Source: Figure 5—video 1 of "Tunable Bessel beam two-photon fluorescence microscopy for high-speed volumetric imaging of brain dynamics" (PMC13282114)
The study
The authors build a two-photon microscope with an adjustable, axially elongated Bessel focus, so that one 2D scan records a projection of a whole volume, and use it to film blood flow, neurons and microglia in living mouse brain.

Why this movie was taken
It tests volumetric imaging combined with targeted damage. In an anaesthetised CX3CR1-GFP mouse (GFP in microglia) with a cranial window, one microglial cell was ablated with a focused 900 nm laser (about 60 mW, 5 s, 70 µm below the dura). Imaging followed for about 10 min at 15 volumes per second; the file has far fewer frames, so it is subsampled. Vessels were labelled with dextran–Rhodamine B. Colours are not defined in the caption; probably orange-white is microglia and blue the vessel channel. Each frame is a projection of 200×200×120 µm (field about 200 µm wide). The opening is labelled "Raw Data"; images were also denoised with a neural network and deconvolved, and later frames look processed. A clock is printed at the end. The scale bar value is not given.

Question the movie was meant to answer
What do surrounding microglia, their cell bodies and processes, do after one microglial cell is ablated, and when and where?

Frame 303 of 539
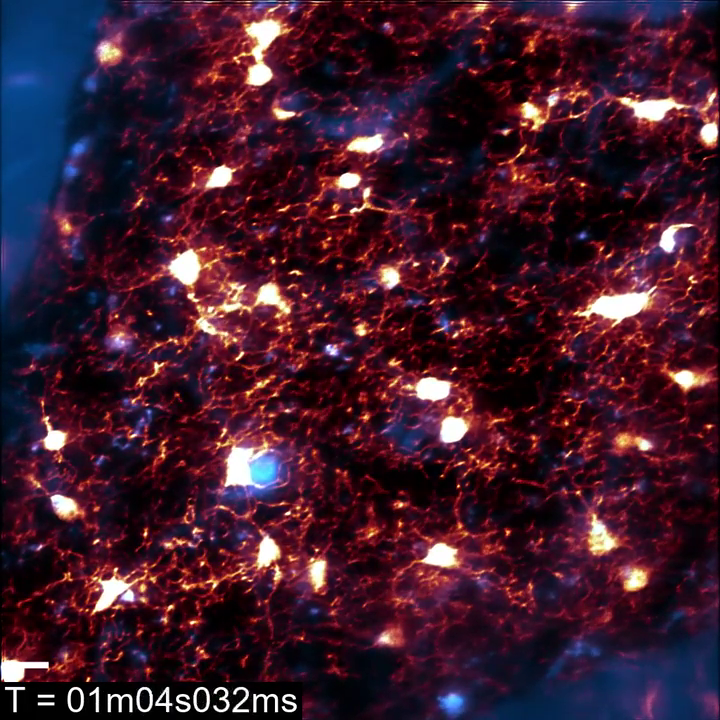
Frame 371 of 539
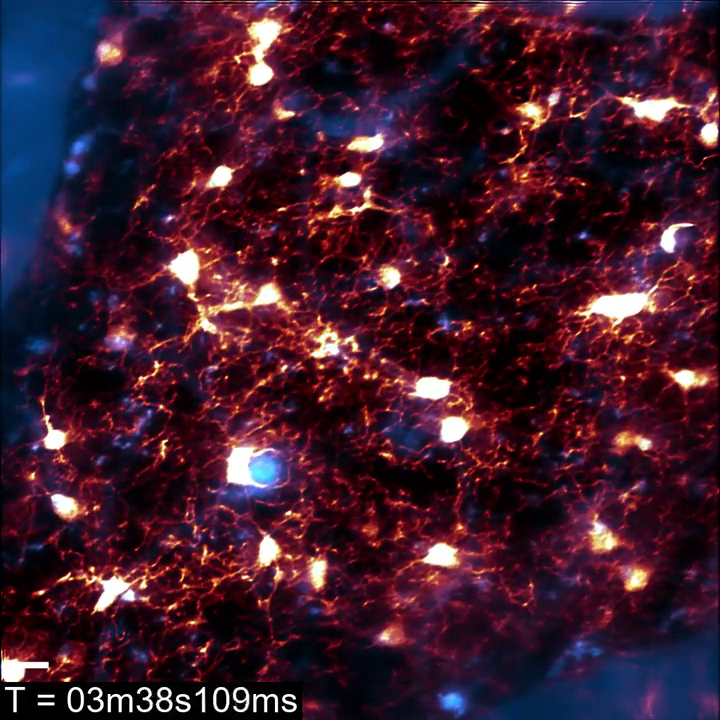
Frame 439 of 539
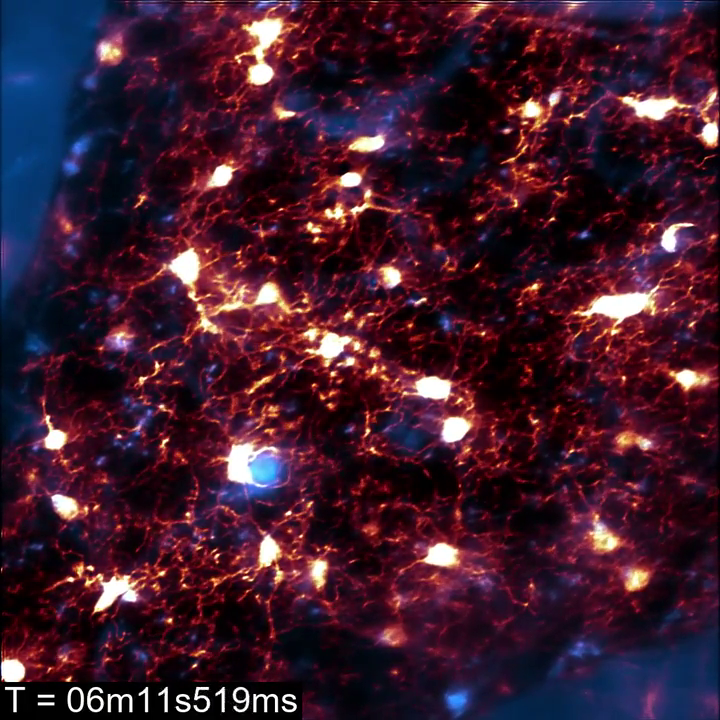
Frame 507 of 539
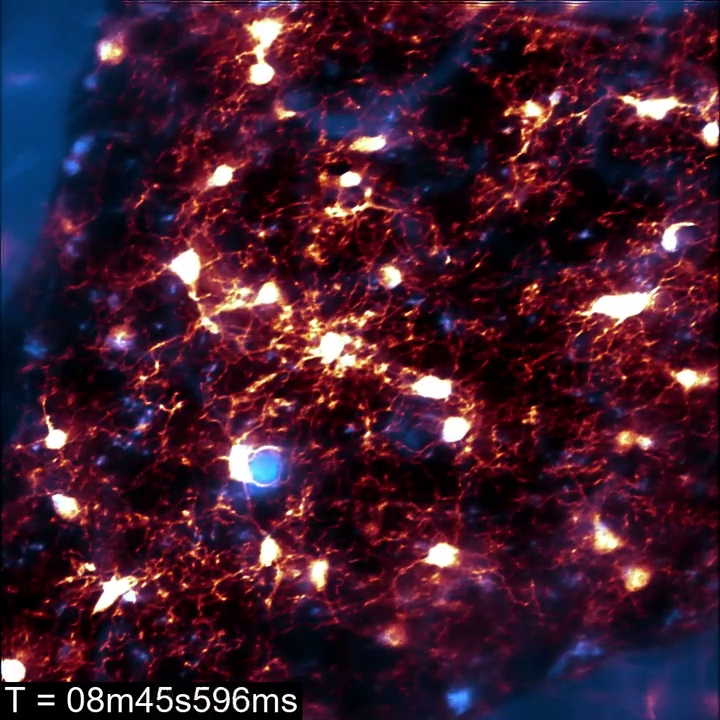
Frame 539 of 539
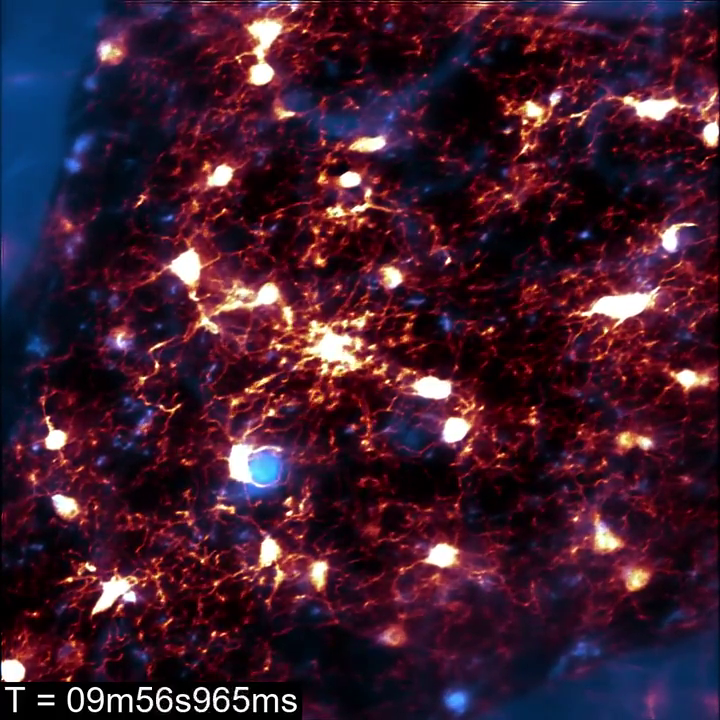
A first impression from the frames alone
A slow accumulation phase follows the fast convergence. Seen: tips close on the speck by about 3 min 38 s and the core fills and levels off near 7-8 µm. Branches around it then brighten and join into a starburst (frames 446-523), and the core widens again to about 10 µm at the end. My notes put coordinated inward motion below 0.2 µm/min during this later growth. Established: CX3CR1-GFP is cytosolic, so brightness reports cytoplasmic volume in the projection. Inference: pioneer tips may seal the site first, after which cytoplasm fills branches already in place or later tips stack slowly behind them. That would separate guidance of tips from transfer of cell volume. Saturation, overlap in depth and processing could mimic part of this.

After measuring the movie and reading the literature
Later microglial arms build up behind the first
In the one wound filmed, neighbouring microglia close their arms on a laser-killed cell within about four minutes, pause, and then arm material builds up around the sealed spot while a few later arms still creep inward further out; the paper already reports these two waves, and whether the build-up is new arms or the filling of existing ones is not settled near the wound.

When one microglial cell is killed, its neighbours send processes to the spot. The first reader saw a fast convergence and a slow build-up, and suggested that pioneer tips seal the site before cytoplasm fills existing branches or later tips stack behind.

What cannot be tested here: raw GFP, depth and parent-cell identity are not in the file, so mass balance and cause stay open. There is one lesion and no replicate; by caption no other movie shows microglia.

The two phases are real at this lesion. A front closes in 12 of 12 sectors at about 3-3.5 µm/min and fills the core by about 3.5-4 min. Rings then dim slightly and rise again to the end. The late rise at 10-20 µm is 1.41-fold, above all 150 random centres, with a flat far field. At r<10 µm one random centre matched the rise, and core size depends on threshold and is display-saturated. The authors' raw projection shows the same starburst, without readable timing.

The reader's 'almost no late inward motion' holds near the core but not further out. Of tracks at 6-13 µm, 18 of 36 moved inward before 200 s; later, 1 moved inward and 2 outward of 43. At 13-27 µm, late movers were 15 inward and 2 outward of 158, in 10 of 12 sectors; random centres average 2.0 and 3.1 and never exceed a net of 6. A separate correlation measure agrees, with 9 of 12 sectors above the null range. Against a clean stall, that measure near the core is a mixture of inward and outward sectors.

Filling versus new tips is unresolved within about 13 µm. Most late gain there lies in formerly dark pixels, but bright pixels dim everywhere by turnover. Against matched controls, already bright pixels gain nearly as much excess (102) as dark ones (123) at 7-10 µm; by 15-20 µm the bright-pixel excess is gone. So late arrivals further out are supported, thickening near the core is also likely, and their shares are unknown. No track was followed into the rosette.

The source paper already states two waves at about 4 and 9 min and shows them in Figure 5E-F. The nearest independent study, in vivo ablation of single microglia, describes a ring closing at constant speed and a different biphasic response; slice studies score closure only. What is left is kinetic detail from one wound.

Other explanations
(a) Cytoplasm filling branches already in place (reader's first option), about 25% as main cause; a contribution at 4-13 µm is likely. For: 58% of net gain at 4-7 µm is in already bright pixels; compared with 80 random centres, bright pixels (>150) gain an excess of 102 at 7-10 µm (z 3.6) and 47 at 10-15 µm (z 1.8), against 123 and 56 in darker pixels. Against as sole cause: at 15-20 µm the bright-pixel excess is 10 (z 0.5) but the dark-pixel excess 31 (z 6.9); at threshold 250 the bright-pixel excess is not significant in any ring tested (z 1.4, 0.0, -1.0), though ceiling effects weaken this; and inward tracks persist at 13-27 µm.
(b) Local side-branching, bulb swelling or outward spread of arrived tips, about 25%. For: late new pixels lie a median 0.8-1.1 µm from old ones, and the saturated core edge moves outward. Not separable from (a) without a membrane label.
(c) Denoising, deconvolution or display artefact, about 5%. Against: flat far field, random-centre nulls, same starburst in the authors' raw time-coded projection, whose timing cannot be read. Saturation does distort the core.
(d) Arrival along depth, hidden by the 120 µm projection: would look like in-place brightening; not excluded.

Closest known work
Nearest overall: the source, PMC13282114 (opened), which reports the two waves. Left as new: radial kinetics with the dip, and counts showing late inward tracks at 13-27 µm but almost none at 6-13 µm, at one lesion.
Nearest independent: PMC6513965 (opened, passages): single-microglia two-photon ablation in mouse cortex, intensity against distance and time; a ring closes at constant velocity (2.6 µm/min, isoflurane, chronic window). Its 'biphasic' response is repulsion then attraction, not late build-up; its supplement was not seen.
PMC6916289 (opened, passages): slices, convergence on a laser ablation complete at about 8 min, scored as clear area, a measure that ends at closure.
PMC5783715 (opened, passages): slices, P2Y12-dependent convergence, clear-area measure.
PMC4424843 (opened, passages): cortical laser injury, peak tip velocity 4.5-4.8 µm/min, bulbous endings; no late phase in passages read.
PMC10929239 (opened, passages): slices; no two-phase kinetics in passages read.
Davalos 2005 and Nimmerjahn 2005 were not opened.

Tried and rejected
Went against my reading: the first occupancy test (only 18% and 6% of net gain in already bright pixels at 7-10 and 10-15 µm) looked like evidence against filling, but bright pixels dim everywhere by turnover; with matched nulls in-place excess is comparable to new-pixel excess at 7-10 µm, so that argument is withdrawn there. The late near-core correlation averages opposing sectors. Ridge fits for late tracks are inconclusive and second-phase onset by radius is irregular.
Mass balance: 0-20 µm gains 624k then 894k; 30-45 µm loses 176k then 200k, but its late ratio 0.945 lies within about 1.6 sd of the random centres (1.03±0.06) and units are non-linear; no conclusion.
Raw correlation velocity understates motion; replaced by filtered correlation and tracking.
Checks failed and were replaced.

